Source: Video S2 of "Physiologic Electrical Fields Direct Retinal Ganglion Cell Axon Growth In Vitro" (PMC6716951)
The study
The authors culture pieces of full-thickness retina from postnatal day 0 to 5 CD1 mice on poly-L-lysine and laminin, pass direct current through the chamber, and follow the axons that project from the explant edge by time-lapse microscopy.

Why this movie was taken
It uses a chamber in which the field direction can be changed by 90° during filming. The explant was grown for 12 hours, then exposed to 200 mV/mm (T = 0). According to the matching figure, the field was turned 90° clockwise at 4 h and 90° counterclockwise at 7 h, with the last still at 10 h. Single panel, grey-scale transmitted light, no fluorescent marker. The black minus and red plus signs are overlaid polarity labels (minus, cathode; plus, anode). Frame interval in this study was 15 or 20 min; no clock or scale bar is visible in the frames checked.

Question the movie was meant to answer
What, if anything, do axons at the explant edge do when the field direction is changed?

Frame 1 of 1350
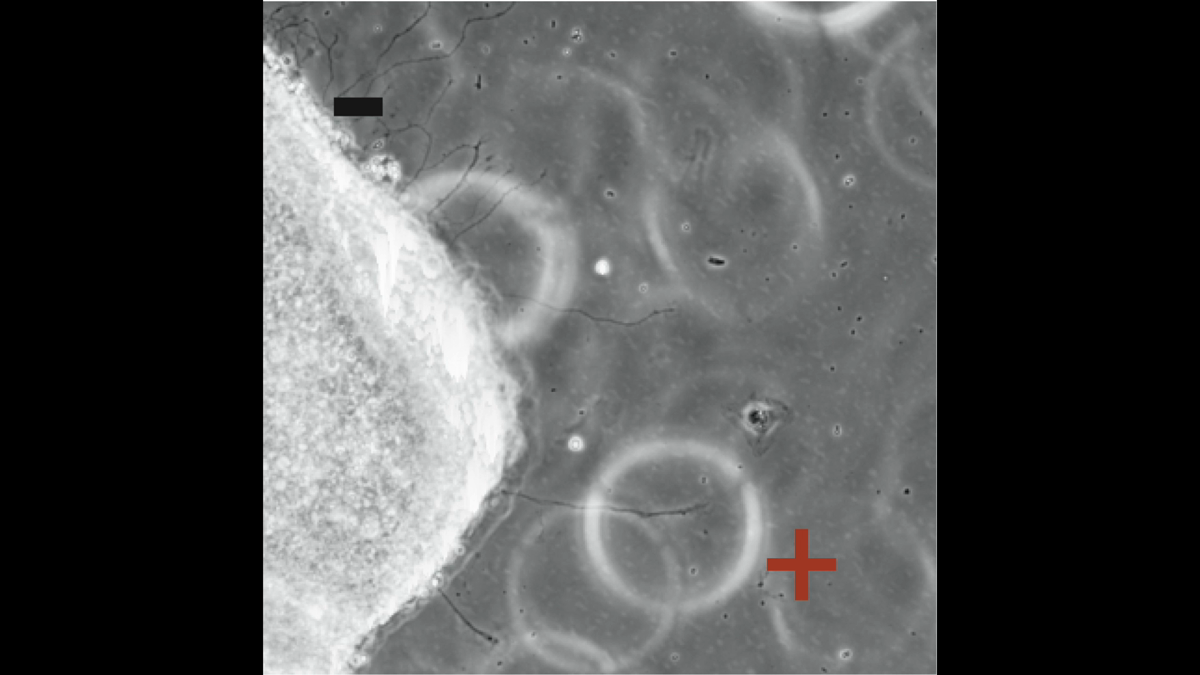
The thick, bright tissue is a piece of newborn mouse retina, and the thin dark processes leaving its edge are most likely axons of retinal ganglion cells, the neurons that in the animal carry the eye's output along the optic nerve to the brain. Each axon lengthens at its tip, where a growth cone grips laminin through integrins, pushes actin-based protrusions forward and lets microtubules fill in behind. The growth cone steers when one side becomes more adhesive or protrusive than the other, normally under chemical and contact cues. Here the added cue is a voltage gradient, and turning it by 90° asks whether growth cones read its direction continuously or simply keep their original course.

After 12 hours of culture, the axons already form a sparse outgrowth, denser and more branched or crossing along the edge nearer the cathode. Most head outward from the local margin, including two long ones crossing open substrate and a short one pointing away from the cathode, so they share no single heading. That fits growth before the field was applied, with exit direction probably set by the explant edge. The uneven density cannot yet be credited to the field. A lone spread cell, perhaps glial, sits on the substrate beyond the axons.

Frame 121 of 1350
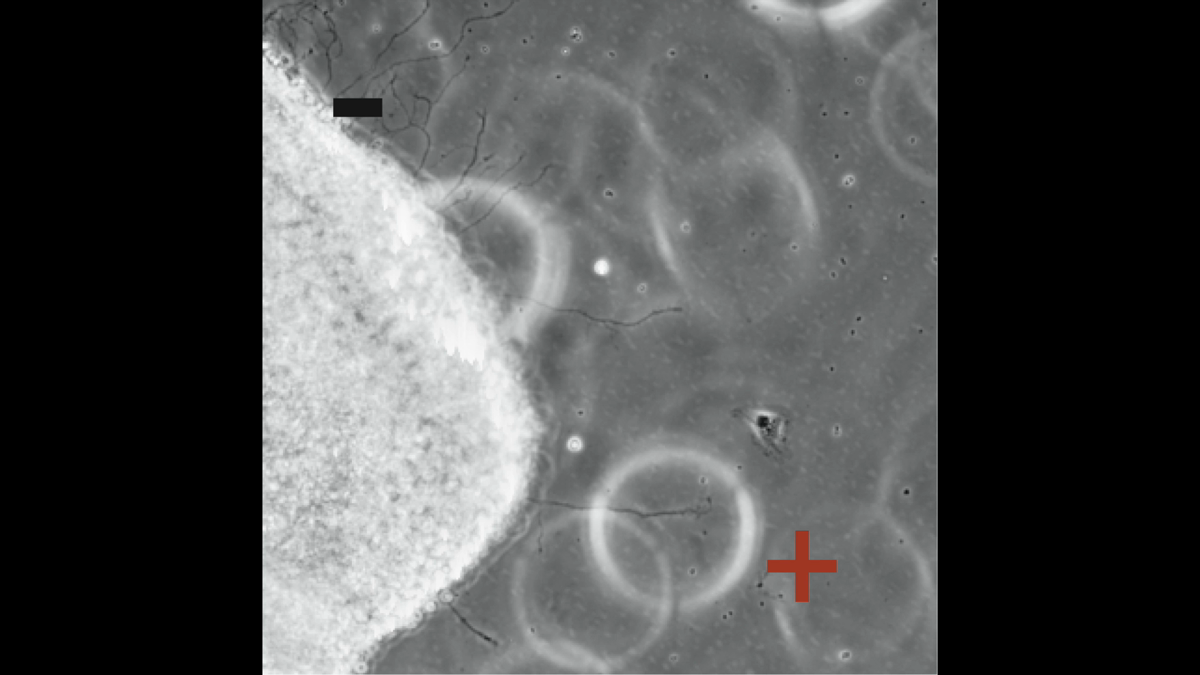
The growth cones nearest the cathode are doing most of the growing, but only some have begun to bend toward it. One axon that left the tissue almost at right angles to its edge now continues nearly upright, its new segment turned roughly 20° toward the cathode and still well short of facing it. Its two outer neighbours lengthen only a little and keep heading outward, while new branches rise in the network nearer the cathode. The lower long axon has only a small hook at its tip on the cathodal side, while its shaft keeps its old course. Bending at the tip while the shaft stays put is what steering by new growth looks like, probably through more actin protrusion on the cathode-facing side. Outward growth and contact between axons could still explain part of it. A short process beside that axon's base now stands out, pointing away from the cathode, so the response is not uniform.

The explant margin also spreads outward, perhaps by cells gripping laminin, and covers axon bases. The short lower axon therefore looks shorter without having retracted; its tip is stalled. The labels show the field has not yet turned.

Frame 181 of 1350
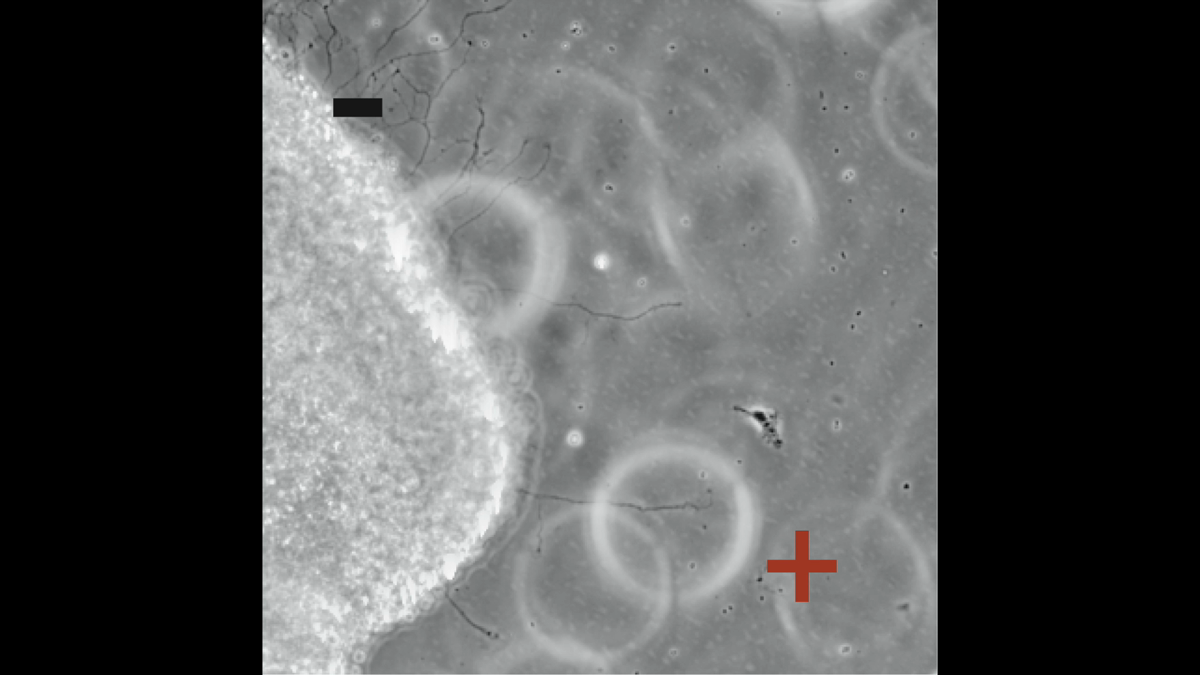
The growth cones on the cathodal side are still steering by adding new axon at their tips. The outermost axon of that group, which had been running obliquely away from the tissue, now bends sharply and sends a fresh segment partly toward the cathode, while its older shaft keeps its course. Its neighbour and the more upright axon beside them lengthen in a similar direction. Agreement among three tips favours a shared cue such as the field over chance wandering, although contact or diffusible signals within the group could contribute.

The middle long axon and the short lower one have not advanced, and the lower long axon's hook has not lengthened, making it weak evidence for turning. Such stalled growth cones probably lack the protrusion needed to express a bias.

The lone cell narrows into a spindle without clearly migrating. The explant's bright margin seems to withdraw, but focus shifted and a thin cellular fringe remains outside it, so retraction is not established. The field has still not been turned.

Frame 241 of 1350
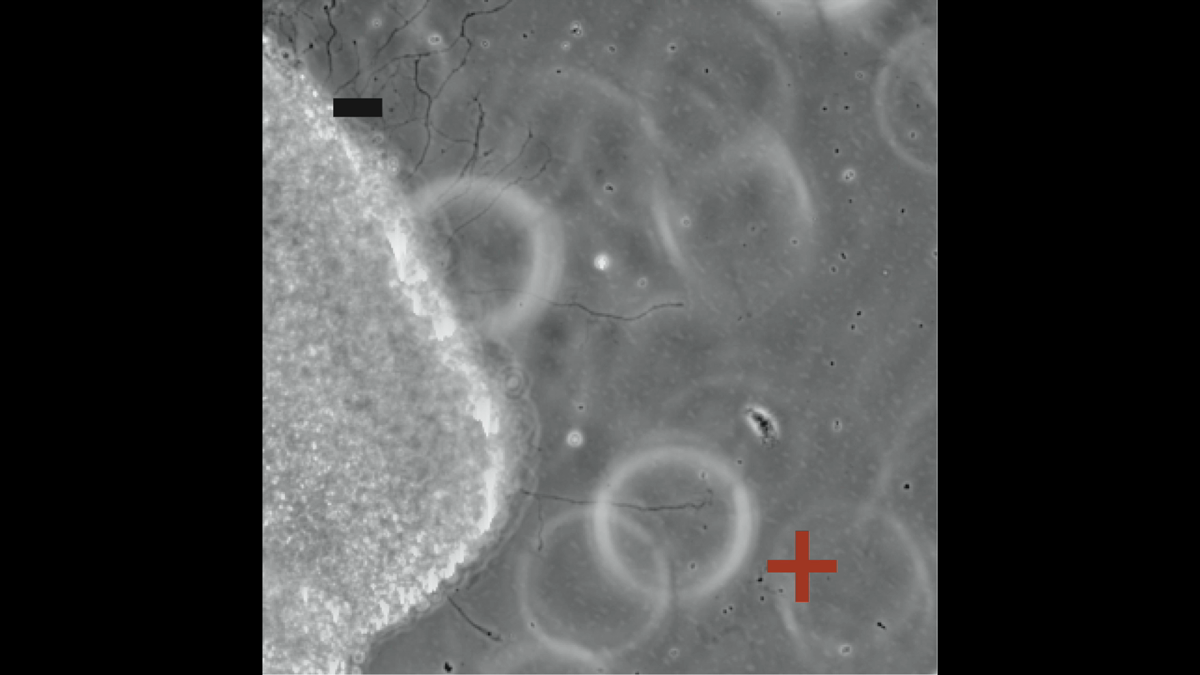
The outermost growth cone on the cathodal side has shifted from reaching outward to turning at close range. Already bent, it now curls its tip back cathodeward toward its neighbour's end, while the older shaft stays put; that neighbour adds a little more axon outward. The upright axon barely lengthens, but a fine side process on its cathodal side now arches toward the next axon and appears to meet it. Some thin branches in that network have disappeared or realigned, as expected if unstable branches are pruned and contacting ones kept. Adhesion between axons could therefore now reinforce or mimic field steering, so this curling is weaker evidence for the cathode alone.

The two long axons and the short lower one remain stalled, which fits a response that needs active growth cones without proving it. The lone cell progressively withdraws its long process and becomes a compact oval, probably through loss of adhesion or actomyosin contraction; division and injury are also possible. The explant's outer fringe holds, so its changing brightness says little. The field is still unturned.

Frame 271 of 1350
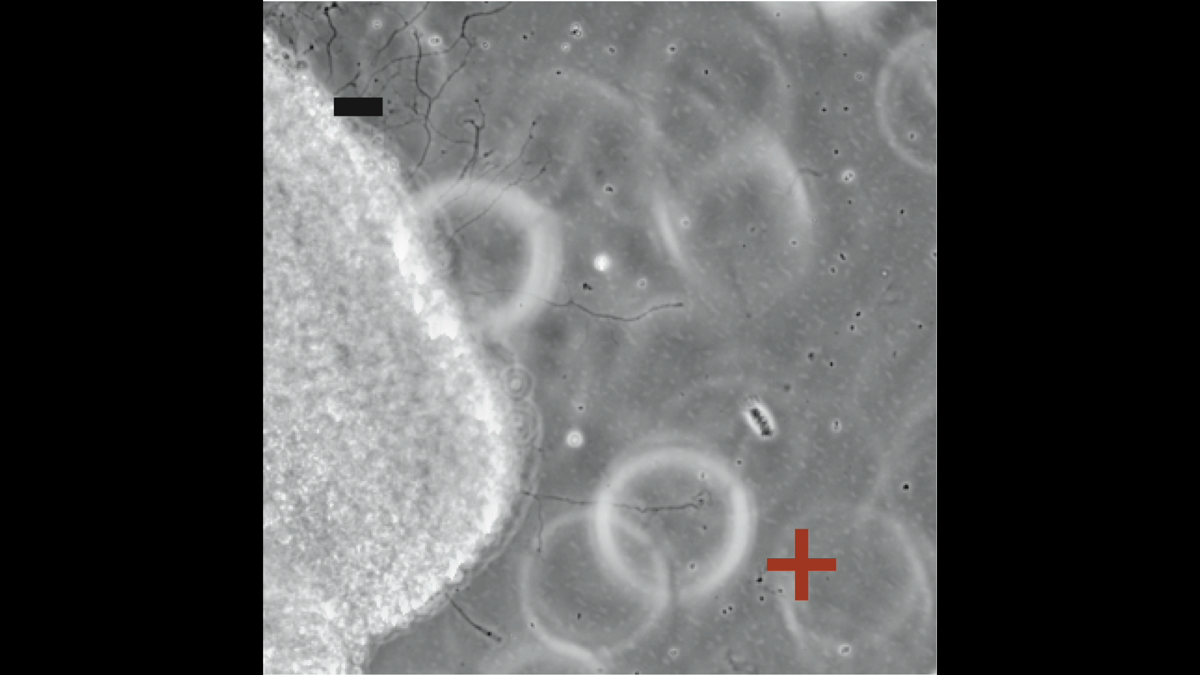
The growth cones on the cathodal side now steer by branching as well as by bending. The upright axon puts out a thick new branch just short of its end, on the cathodal side, and the branch already hooks toward the cathode. The old leading tip has not pulled back: it stays where it was, joined by a segment that has thinned, probably as cytoplasm and microtubules shift into the new branch. A second protrusion on the favoured side, with the first left behind, would let an axon change course without bending its shaft. Its side process already touches the cathodal network, so contact could also have favoured that side.

The outermost axon keeps its curl, though its far part is thinner and fainter, so its contact with the neighbour is not yet secure. The neighbour's tip lengthens outward past it. Closer to the cathode, a branch has straightened or extended outward, so remodelling is not uniformly cathodeward.

The lower long axon's hook thickens into a compact loop or expanded growth cone without advancing, so its tip is active again, though this is not net turning. The middle long axon remains stalled. The lone cell is a smoother oval with a dark central band; division is possible, but no daughters are visible. The field remains unturned.

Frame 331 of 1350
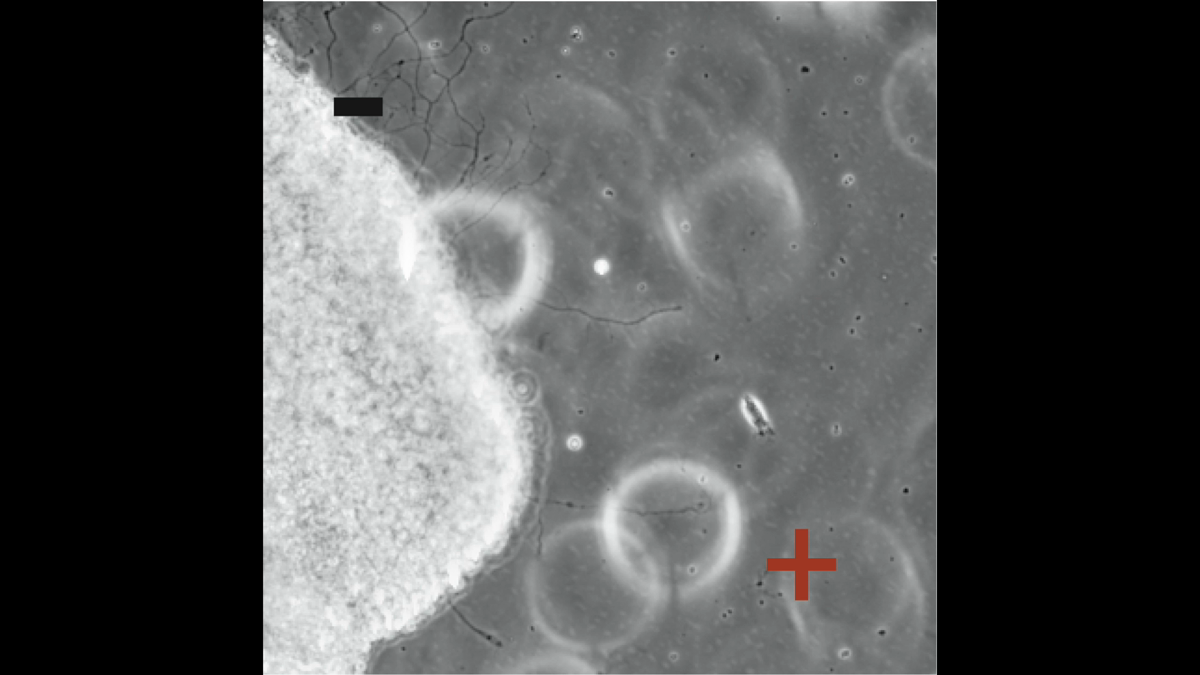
The growth cones on the cathodal side now produce their clearest steering so far. The upright axon's new branch extends well past its earlier hook, heading within about 10° of the cathode, and joins the next long strand of the network; the axon's old tip stays as a slender outward-pointing stub. The branch was aimed at the cathode before it made contact, so the field is a good explanation, although a neighbour lay in the same direction and may have captured it. The outermost axon's faint curl thickens again and reaches its neighbour's shaft. That neighbour has lengthened, mainly outward with a slight cathodal lean, and a short axon between the groups has also advanced. Cycles of actin protrusion and retraction, with microtubules consolidating some extensions, probably let these axons re-test direction.

The lower long axon's terminal loop has opened, and a thin tip may just be emerging beyond it on the cathodal side, though an out-of-focus halo hides the join. The middle axon remains stalled. The explant fringe spreads slightly farther, while the lone cell remains compact with no daughters. The field is still unturned, so this remains the baseline.

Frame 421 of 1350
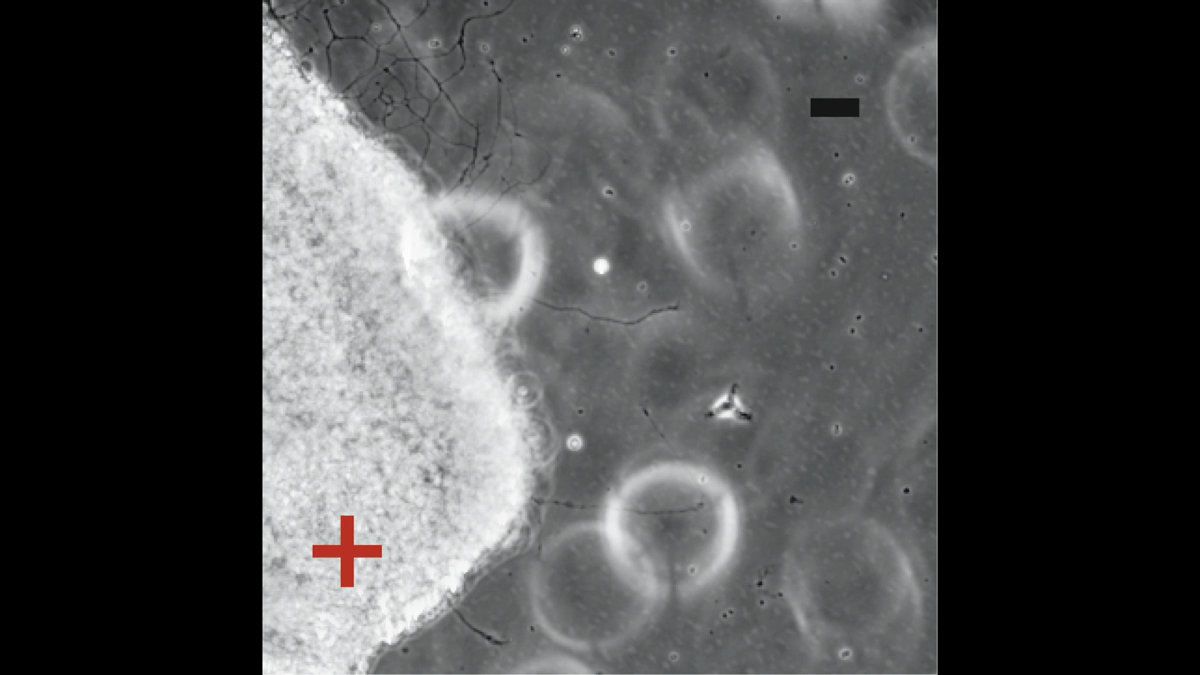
Growth cones make their clearest cathodal advance so far, but before the field turns. The lower long axon, stalled until now, sends a thin process out of its terminal loop: it makes a turn of roughly 120° from its shaft and runs straight, within about 15° of the original cathode, while the shaft keeps its course. This axon lies far from the others on open substrate, so contact cannot explain the turn, and biased actin protrusion at the tip is likelier.

In the cathodal group, the short axon between the groups grows fastest, outward and partly toward the original cathode. The neighbour and the outermost axon's end now run up beside it as a thinner, nearly parallel strand, so adhesion may be guiding them. Most of this gain is in place before the labels switch at the end of the interval, so these shapes record the first field. Nearer the tissue, branches form a denser, looping mesh, only partly explained by sharper contrast.

The long middle axon stays stalled. The lone cell first shortens, then puts out three processes as it re-spreads. That argues against division or lethal injury and favours reversible loss of adhesion.

The cathode now lies out beyond the explant edge, roughly opposite the tissue, so turning should show as new tip growth bending away from these established shafts.

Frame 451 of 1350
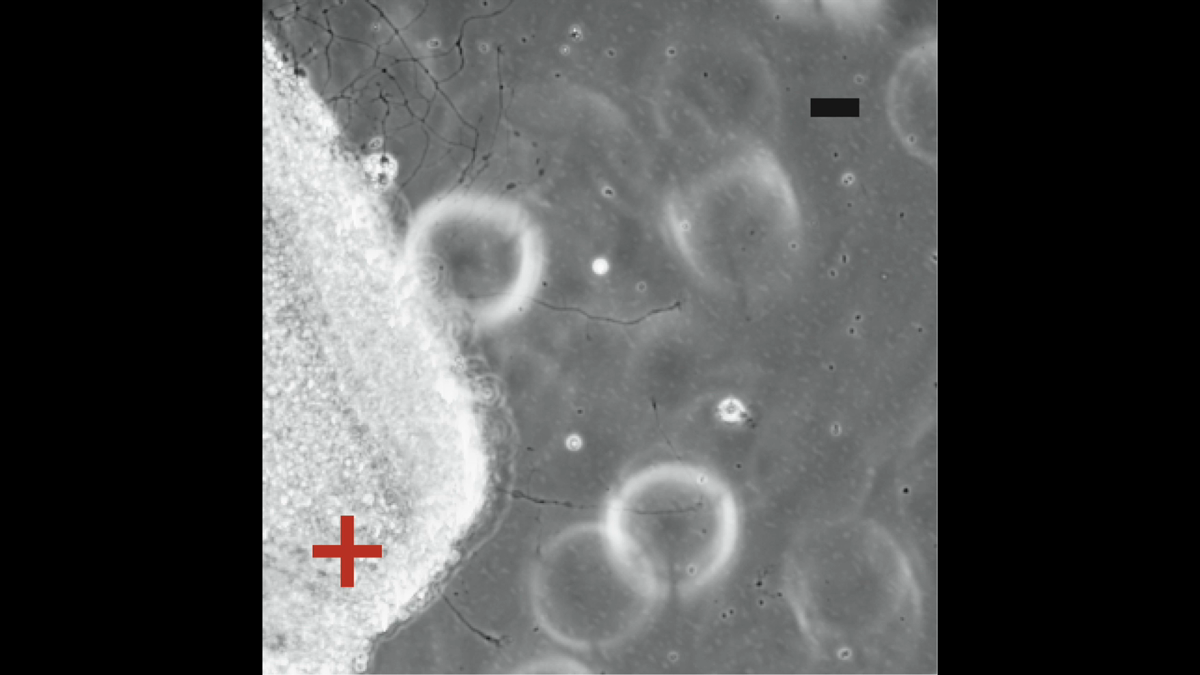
Growth cones show the first hints of reorienting after the field turned, but by retracting and re-angling as much as by growing. In the cathodal-side group, the long upright strand that has just grown out from between the groups straightens the end that leaned toward the old cathode and lengthens slightly. The lower long axon's new distal process shifts its tip toward the new cathode, while the long-stalled middle axon tilts its tip up slightly. These are small, early changes, though their agreement fits new actin protrusion on the newly cathode-facing side. The short lower axon broadens its tip without advancing.

The outermost axon's curved end, which had turned toward the old cathode, breaks into scattered beads, and the mesh simplifies, suggesting that some segments are degenerating rather than re-aiming.

The explant changes most: its margin and outer fringe both pull back, exposing axon bases and a rounded cell cluster that the tissue had covered, so this is more than refocusing. Tissue contraction or weakened adhesion is likely, and tension on the axons could straighten some of them without any electrical steering. The lone cell rounds up again, losing most of its processes, so its re-spreading was temporary.

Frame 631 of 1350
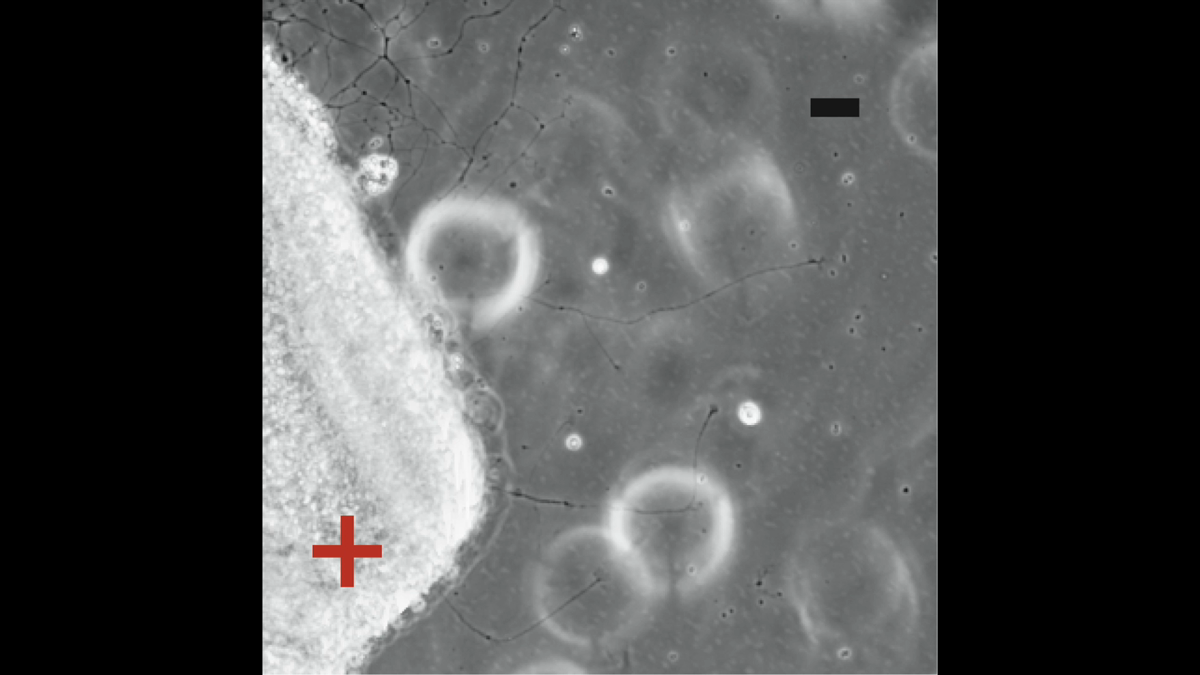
Growth cones now turn toward the new cathode by building new axon beyond their old tips. The short lower axon, which had pointed away from the original cathode, pauses with a broadened tip, then bends by about 75° and grows within about 10° of the cathode's direction while its older shaft holds its course. The long-stalled middle axon resumes steady extension in the same general direction. The upright axon first shoots straight outward, then curves over near its end. A neighbour peels away from its side, and a fine branch from that corner grows cathodeward too.

The lower long axon's end first shortens and swings off the old cathode's side, then regrows toward the new one, though still short of facing it.

Because these axons are far apart, contact cannot easily explain their agreement, and tension would not add length; field-biased protrusion is likelier. Yet the middle axon also lengthens a side branch roughly at right angles to that heading, so branching is less constrained. Strands near the tissue coalesce into straighter, thicker tracks, probably through adhesion and tension. The lone cell stays round.

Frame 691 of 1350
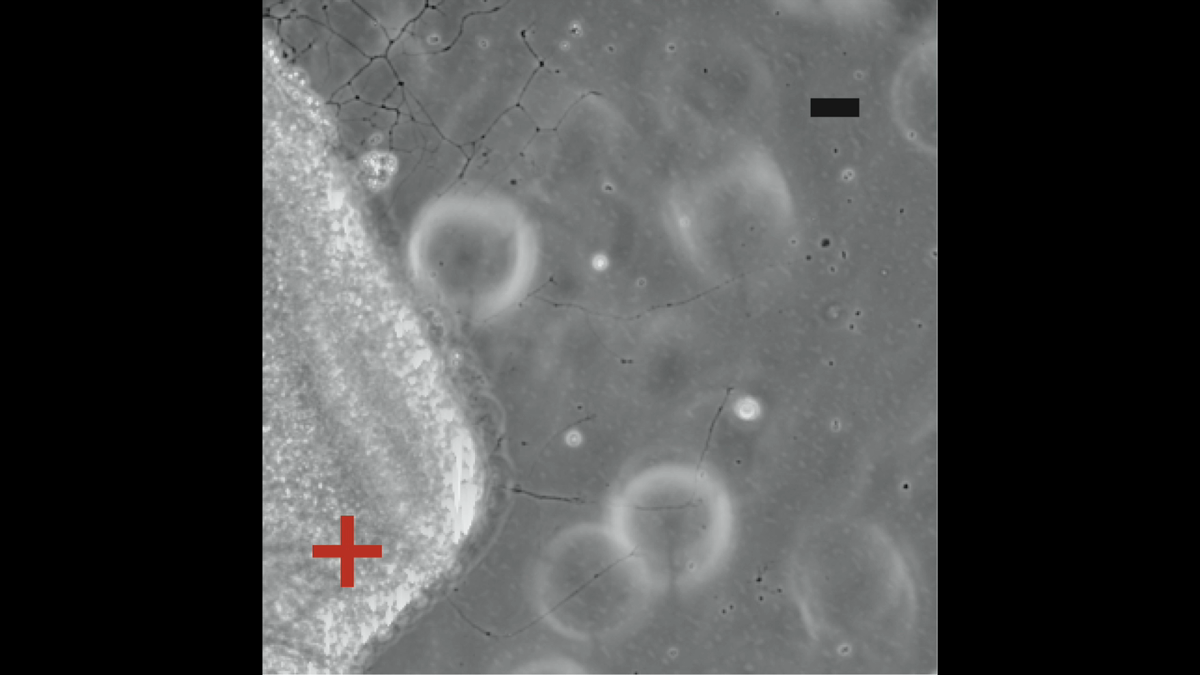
Growth cones keep extending toward the cathode, which has not moved, but some of that growth proves unstable. The short lower axon lengthens steadily along its turned course, and the distal end of the lower long axon advances and straightens. The fine branch beside the upright axon also reaches farther cathodeward. Two slender processes nearer the explant become easier to follow and point roughly the same way, so the bias probably reaches younger growth too.

The middle axon first turns its tip more steeply cathodeward, then its end fades abruptly, leaving a dark clump near the former tip. This may be growth cone collapse or local degeneration, although lower contrast makes the loss uncertain. The upright axon loses its cathodeward arch in the same late step and becomes kinked, probably through partial detachment and recoil under tension. The field therefore seems to bias where axons grow without securing each new segment, which still needs adhesion and microtubule support.

